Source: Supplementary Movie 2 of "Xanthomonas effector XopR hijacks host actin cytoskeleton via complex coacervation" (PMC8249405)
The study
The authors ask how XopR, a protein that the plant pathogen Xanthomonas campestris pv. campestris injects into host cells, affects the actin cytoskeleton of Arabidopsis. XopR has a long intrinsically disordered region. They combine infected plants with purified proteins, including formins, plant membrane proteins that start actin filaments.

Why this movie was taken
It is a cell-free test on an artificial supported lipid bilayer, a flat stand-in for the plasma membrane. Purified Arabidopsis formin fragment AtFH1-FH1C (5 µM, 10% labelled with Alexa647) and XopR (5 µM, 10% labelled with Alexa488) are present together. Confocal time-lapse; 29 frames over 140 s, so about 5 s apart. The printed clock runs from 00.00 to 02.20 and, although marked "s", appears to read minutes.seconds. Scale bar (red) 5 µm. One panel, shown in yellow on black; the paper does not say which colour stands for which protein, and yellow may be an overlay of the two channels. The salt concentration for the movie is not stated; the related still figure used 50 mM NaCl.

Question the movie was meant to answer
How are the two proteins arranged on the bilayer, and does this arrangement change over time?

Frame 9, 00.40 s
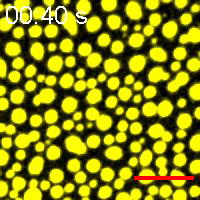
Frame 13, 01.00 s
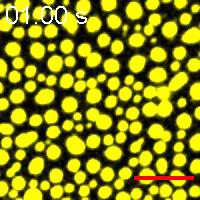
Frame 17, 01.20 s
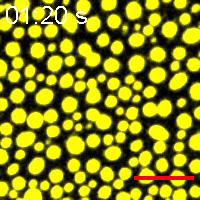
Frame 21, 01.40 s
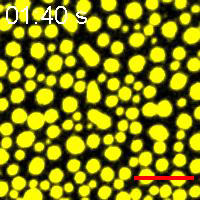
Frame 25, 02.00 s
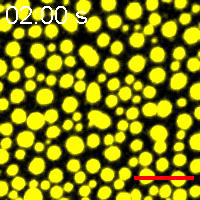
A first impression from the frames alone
Near-equal touching pairs of similar size have different fates: one merges, the other keeps its waist to the end. Seen: both pairs come into apparent contact in the first third of the movie. One becomes a waistless capsule by about frames 19-21; the other is still a dumbbell at frame 29, with only slight waist broadening. From established knowledge, two droplets of one simple viscous liquid and similar size should open their neck on similar timescales once connected. Inference: something other than size and bulk viscosity gates joining. Candidates are a thin unresolved gap or protein skin, local membrane pinning, different formin:XopR ratios, or different gelation states between condensates. Blur of saturated edges can bridge a gap, so physical connection of the stalled pair is not proven.

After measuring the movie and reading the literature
One touching droplet pair stalls while others merge
On an artificial membrane, five of seven measured pairs of touching formin-XopR droplets lost most of their waist within about a minute, while one pair of similar size opened a neck at the usual early pace and then stayed dumbbell-shaped for the remaining 85 seconds; the cause is not known.

The tests that would decide the cause could not be run: there is no unsaturated two-colour image, no bleaching of one lobe, no height and no longer record. What follows is a confirmed difference with an untested mechanism.

The first reader saw two similar touching pairs end differently, and this is correct. Pair A, right of centre, and pair B, left and below, both become bridged at frame 8. B's waist grows to 13.2 px by frame 29 and a third near-equal pair, C, reaches 12.6. A reaches 5.6 px at frame 12 and gains almost nothing to frame 25: 0.07 px per frame, against 0.51 and 0.74, with the same contrast at three thresholds. Merging pairs shorten by 18-28%, A by 4%. Over all seven pairs measured, one stalls, five open and one larger late pair is undecided. Drift and isolated droplets do not explain this.

The useful detail is when A stalls. Five frames after opening it is ordinary (5.7 px against 4.6-6.3); at ten frames it has fallen behind (6.0 against 7.1-10.0). This points away from a barrier to first joining and towards something that halts a neck already open. It is not proof: about a quarter of pixels are saturated, and although the best blur estimate makes A's lobes overlap, an added neck did not improve the fit.

Pinning or friction of the droplet edge on the bilayer is my leading explanation, at about one in three. A's outer ends do not move, and Fig. 3h shows many unrelaxed shapes at 15 min. Yet still ends also follow from not merging, and A's right lobe rounded up just before contact, so its edge was not fixed all round. That rounding also argues against a gelled lobe. A hidden gap, different heights, different composition and plain scatter in a small sample remain open.

Two points I first read in favour failed on re-checking. A's rise in the last frames is absent at the lower threshold. The apparently stalled pair in XopR-only Movie 1 has a visible gap; a joined dumbbell there lost its waist in one to two minutes. So the stall does not repeat, 0 of 1 testable movie.

The paper does not discuss unequal merging in the text, figures and supplements I could open. The nearest paper, PMC8924231, reports arrested merging in simulation. What is left is a single unexplained slow pair beside faster neighbours: real, but ordinary until repeated.

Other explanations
1) Gelation, ageing or composition differing between droplets (about 20%). For: arrest is known in simulations. Against: A's right lobe rounded seconds before contact, so that lobe was fluid. Label ratio unreadable. 
2) A never truly joined: thin gap or skin (about 20%). For: saturation makes touching discs look waisted and the model is degenerate at high gain; adding a neck did not improve the fit; in Movie 1 a thin gap between neighbours lasts many minutes. Against: measured edges fit sigma about 1.2-1.4 px and gain about 255-300, and with fixed sigma 1.3 and gain 285, A goes from a 1.6 px gap at frame 4 to overlaps of 1.0 px at 14, 1.5 at 20 and 2.7 at 29. Residuals of 15-20 grey levels leave this suggestive only. 
3) Different heights or contact angles, so similar outlines hide different volumes (about 15%). Not testable in one plane. 
4) Ordinary spread in merging times, with A the slow tail of 7 (about 10%). For: E is close to A at ten frames and the sample is small. Against: A shows almost no progress from frame 12 to 25. Drift, focus and outline size are not enough: drift is 0.3 px or less, isolated droplets are stable, and outline size differs by about 10%.

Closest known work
Nearest: PMC8924231 (opened, passages): simulated pairs of tangent condensates stay incompletely merged when ageing outpaces coalescence. Same: arrested merging of equal droplets. Differs: simulation, no surface, fate set by binding strength, size and age. 
PMC11788481 (opened, passages): simulated sticker-spacer clusters fail to merge when bonds exchange slowly; compared with protein-RNA experiments. Differs: the condition as a whole arrests. 
PMC8514506 (opened, passages): viscoelastic relaxation governs fusion time of condensates; droplets suspended between beads. 
PMC8315427 (opened, passages): review of condensates on membranes; passages read do not discuss pinning. 
PMC8016194 (search opening only): contact-line pinning on surfaces. PMC9361016 (search opening only): clusters on supported bilayers. 
Left as new: only that one pair differs from its neighbours in the same field on a bilayer.

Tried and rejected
Waist measurement with wrong coordinates, crashed and discarded. Telling gap from neck by image modelling: inconclusive. Label ratio from red and green: impossible. Late release of A in frames 25-29: seen in a check, dropped after it failed at threshold 128. A stalled joined pair in Movie 1: suggested by low-magnification sheets, dropped because enlargement shows a gap. Drift and focus as cause: rejected. Small-droplet survey rows unreliable. The last line of a check crashed on a pair that never opened; values above it are valid.

